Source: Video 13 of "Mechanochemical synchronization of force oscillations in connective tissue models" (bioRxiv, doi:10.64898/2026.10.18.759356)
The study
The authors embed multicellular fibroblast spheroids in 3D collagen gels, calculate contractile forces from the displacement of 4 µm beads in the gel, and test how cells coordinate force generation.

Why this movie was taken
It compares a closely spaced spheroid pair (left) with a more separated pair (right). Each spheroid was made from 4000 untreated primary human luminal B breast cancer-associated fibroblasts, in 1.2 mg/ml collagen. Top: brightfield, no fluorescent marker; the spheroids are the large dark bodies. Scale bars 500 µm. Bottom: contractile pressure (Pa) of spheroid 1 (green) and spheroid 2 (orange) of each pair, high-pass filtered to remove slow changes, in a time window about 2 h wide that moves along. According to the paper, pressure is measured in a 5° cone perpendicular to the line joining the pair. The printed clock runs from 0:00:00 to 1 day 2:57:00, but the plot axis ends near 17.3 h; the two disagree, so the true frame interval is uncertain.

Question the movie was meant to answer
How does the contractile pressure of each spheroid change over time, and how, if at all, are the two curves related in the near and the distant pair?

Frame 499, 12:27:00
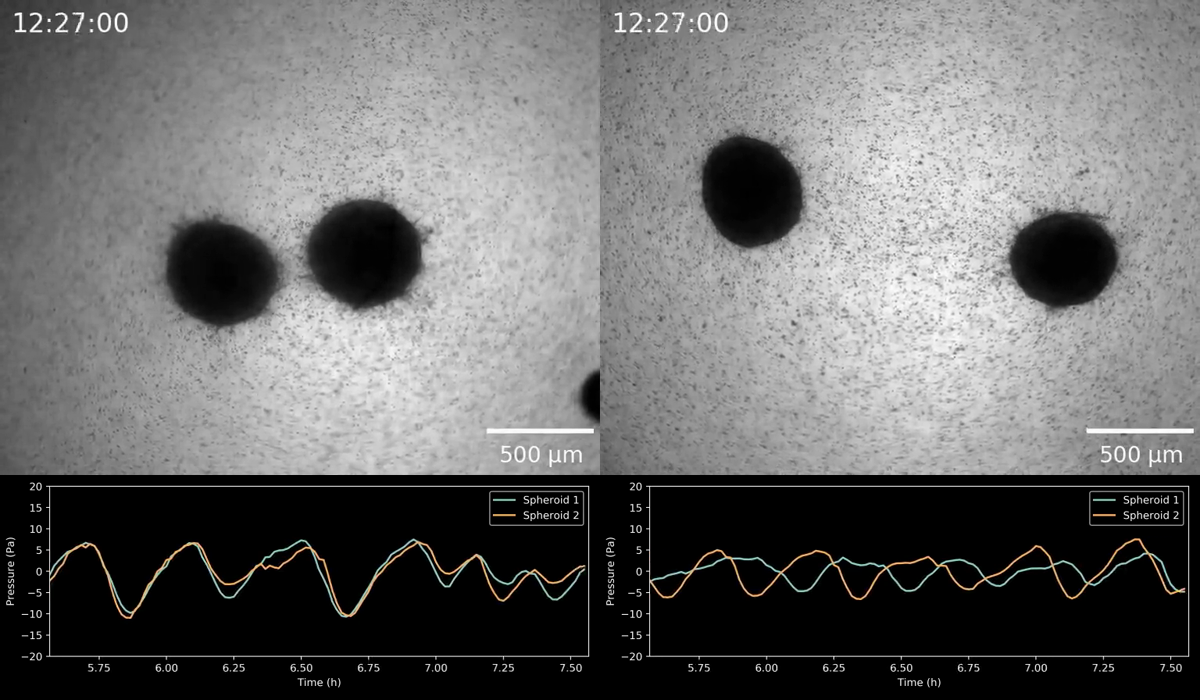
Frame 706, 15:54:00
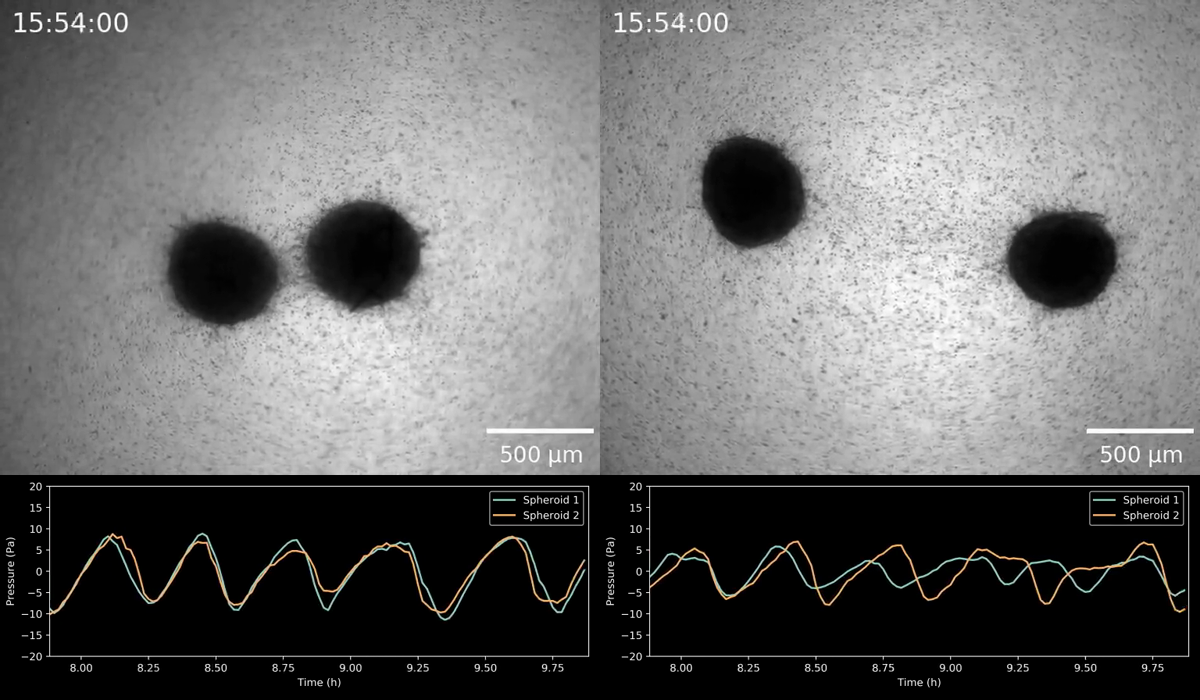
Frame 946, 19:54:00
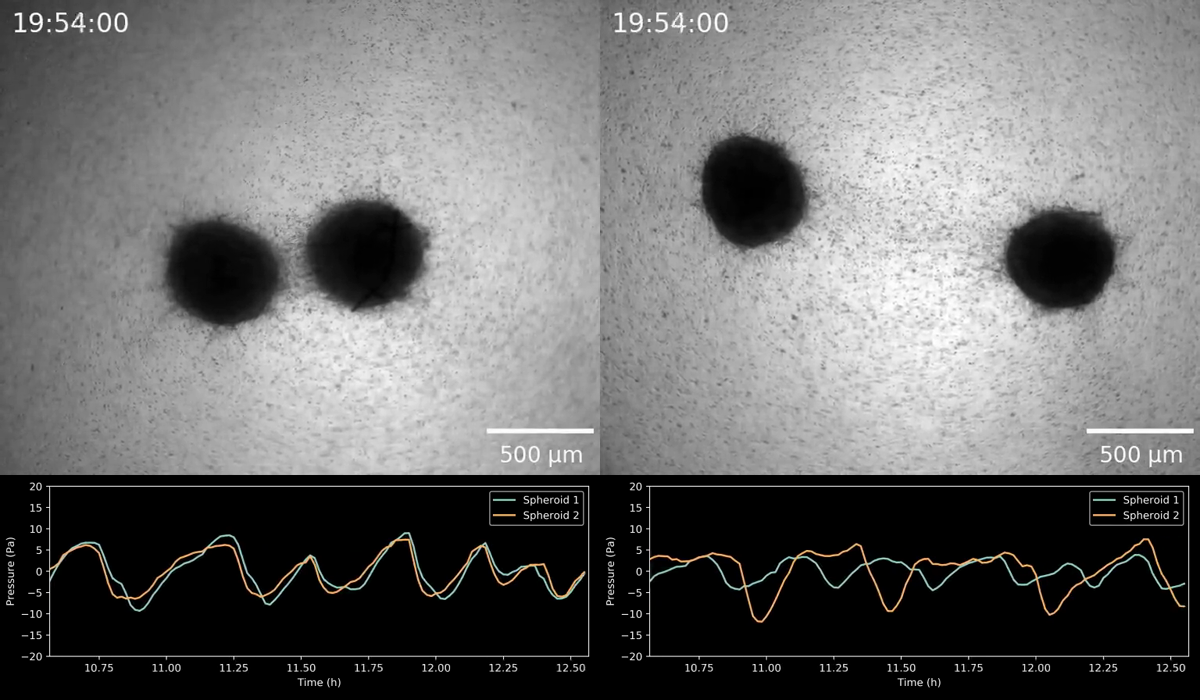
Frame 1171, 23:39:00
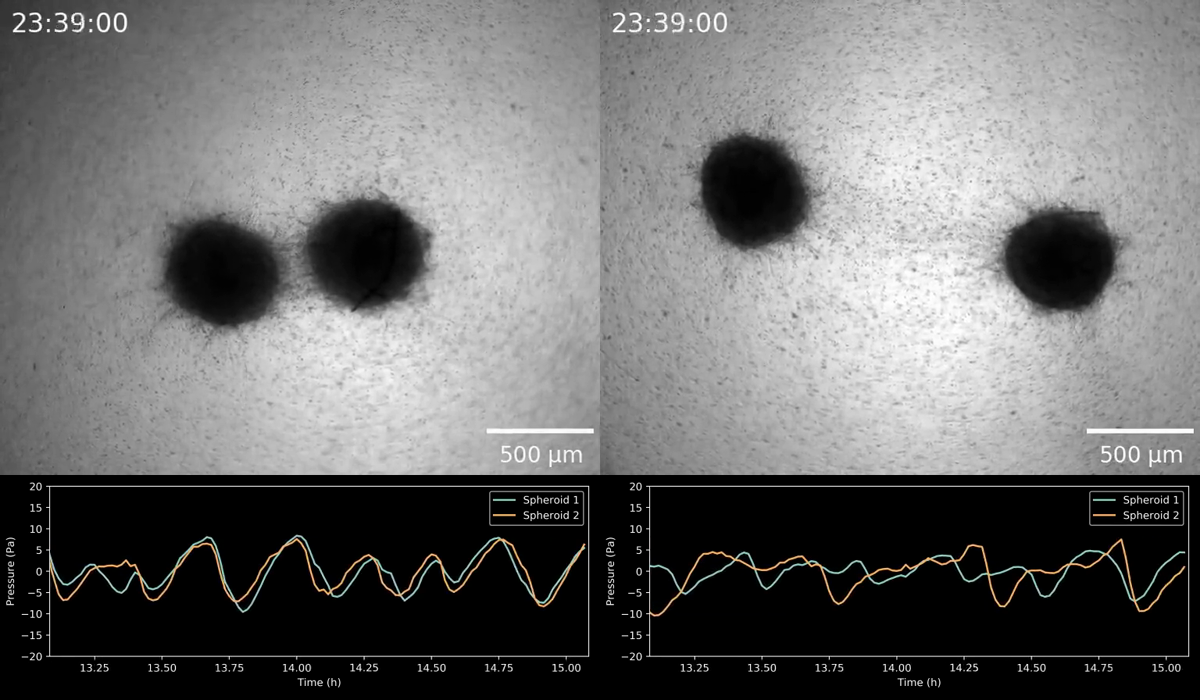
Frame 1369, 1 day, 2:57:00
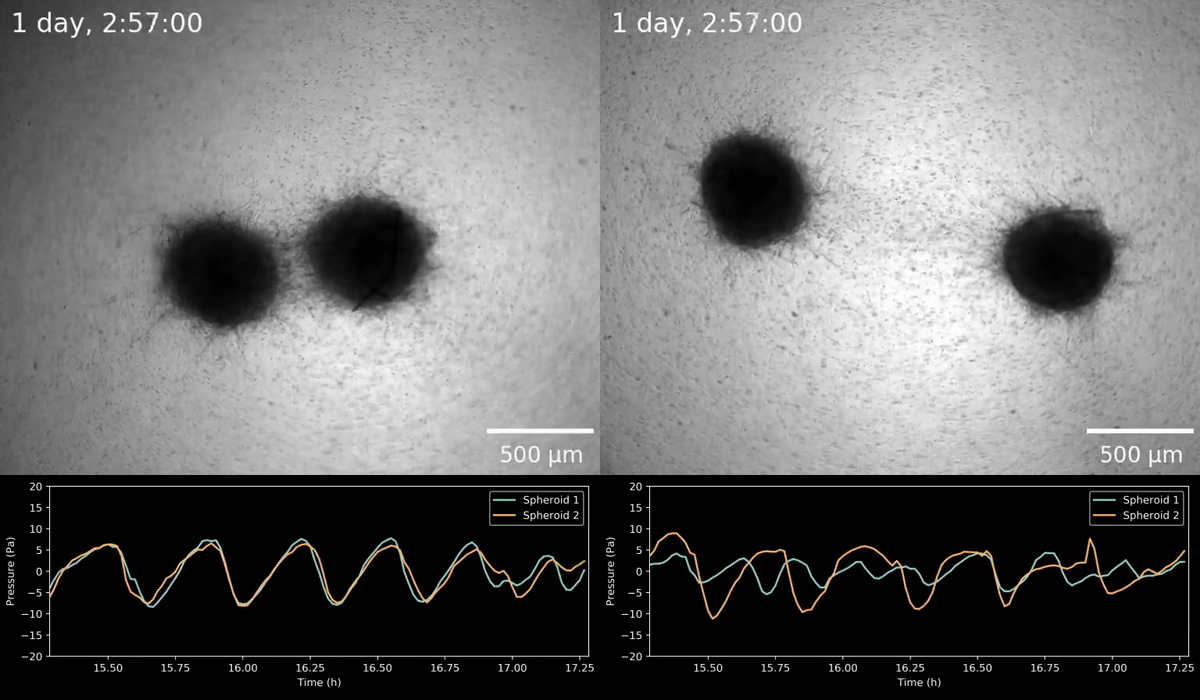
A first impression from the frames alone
A missed beat in one partner, followed by rejoining. Spheroid 1 dips to about -5 Pa while spheroid 2 holds a plateau near +1 to +2 Pa, and on the next large cycle the two fall together again. A failed trigger followed by recapture is what coupled oscillators with a refractory or sub-threshold state would show. It also argues that the two measurements are not simply one gel deformation read twice. The plateau could mean that spheroid 2 had not rebuilt enough tension to be triggered.

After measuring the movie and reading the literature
One spheroid skipped; its curve echoed the neighbour
In one closely spaced pair of fibroblast clumps that usually pulse together, one clump once fell out of step, but gel movements suggest it was the other clump than first thought: spheroid 1 pulsed once while spheroid 2 pulsed twice, and the small dips in spheroid 1's curve were largely spheroid 2's pulses felt through the gel.

What cannot be tested comes first: this is one near pair, seen at 3-min intervals in compressed video. The authors' original images and other pairs are not available, so cause and generality stay open. The test of recapture came out against the first reader.

Two fibroblast spheroids about 0.7 mm apart pull on a shared collagen gel and usually let go together. Near 13.3 h spheroid 1 dipped alone while spheroid 2 stayed level. The mismatch is real: 1 of 41 spheroid 1 troughs after 4 h has no spheroid 2 trough within five minutes. But spheroid 2 kept time, releasing at 13.13, 13.47 and 13.78 h.

I measured bead motion directly. This exposed a trap in the movie: the pictures follow the printed clock at 3 min per image, while the plot beside them shows an earlier time. Realigned, gel patches follow the curves with r up to 0.92.

The displacement maps put the 13.13 h release on spheroid 2 (R2 0.88) and the 13.48 h release near it (R2 0.66). Between them spheroid 1 relaxed while spheroid 2 tightened, a small release poorly fitted by one source (R2 0.35). Both released at 13.8 h. The better reading is that spheroid 1 slipped one beat, and that its flanking dips are mostly its neighbour's recoil. A weak release of its own at 13.13 h is not excluded.

The echo recurs. In 5 of 5 lone spheroid 2 releases in the plotted period, spheroid 1's curve dips, though gel close to spheroid 1 hardly recoils. Some of this pair's plotted correlation is therefore probably passive. The amount is unknown: the separated correlation is 0.13 to 0.64, depending on the assumed decay law, against 0.89 plotted.

Some locking probably remains. Release timing beats an interval-shuffled null in three of three separations (p 0.001-0.014), and the far pair does not (p 0.80). Against this, a circular-shift null was not clearly beaten, and with the best-fitting decay law the timing match fell below its mean.

The reader was right that the two signals differ and that a beat was missed, but probably named the wrong partner. After slips, the next beat was aligned in 30-43% of cases against a base rate of 57-59%, so recapture is unsupported. No refractory state was tested.

The preprint summarises synchrony by whole-trace correlation. Fig. 6d appears to show a sibling event near 7.25 h without comment. Slips and skipped beats are known for driven heart cells. What is left is a new case, in one pair, and a caution about crosstalk.

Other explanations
1. S2 missed a beat (first reader), about 5%: S2 releases at 13.13, 13.48 and 13.78 h in plot and beads.
2. S1 fired an extra early beat, as the plot literally shows, about 12%: needs S1 releases at 13.13 and 13.48 h; the 13.48 h one is absent in the rings (+0.21 px), the 13.13 h one is small (-0.25 px against -0.94 in S2), which leaves some room for a weak S1 release.
3. Filter, cone, plot or bead-subset artefact, under 5%: seen in independently measured bead motion, in several sectors, though weak above S1.
4. One gel deformation read twice: rejected for this event (opposite signs at 13.33 h), partly true in general (5 of 5 echoes).
5. Active recapture: not supported. The beat after a slip is within 0.2 cycle in 43% (7 slips, rings) or 30% (10 slips, n=1), against base rates of 59% and 57%. Too few to exclude it.
6. Refractory or sub-threshold S2: not needed, since S2 did not skip. Refractory S1: untested.

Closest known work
Nearest opened: PMC5797104 (theory of mechanically driven cardiomyocytes; passages read). Same: entrainment, phase slips near the locking threshold, and skipped or added beats from noise. Differs: a probe-driven heart cell, seconds scale. Left as new: the same class of slip in one pair of fibroblast spheroids about 0.7 mm apart in collagen, and its masking by crosstalk.
PMC13738475 (source preprint; opened, a check, and its PDF read): same data and synchrony; no slip or crosstalk account found.
PMC3653915 (myofibroblast calcium oscillations; passages read): coordination in contacting cells only.
PMC3973360 (coupled flagella, lag-lock-sync-slip) and PMC8313529 (cardiac spheroids communicating mechanically): abstracts only; similar class, different systems.

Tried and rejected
Treating plot and picture in a frame as simultaneous gave no match; fixed in a check. The circular-shift null was not beaten clearly by any separation and failed for n=0.5; I prefer interval shuffling because both rhythms are regular, but the choice was made after seeing the first result. Better-than-chance recapture: not found. Fixed leader: a lag of S1 behind S2 of up to 3 min is at the sampling limit and not claimed. Two candidate lone events failed the map check: 18.43 h is a joint release and the 20.38 h centre lies nearer S2. SI Video 7 is too incomplete to count. Tests not runnable here: other cones and filters on the original data, other near pairs, calcium or perturbation to test cause.

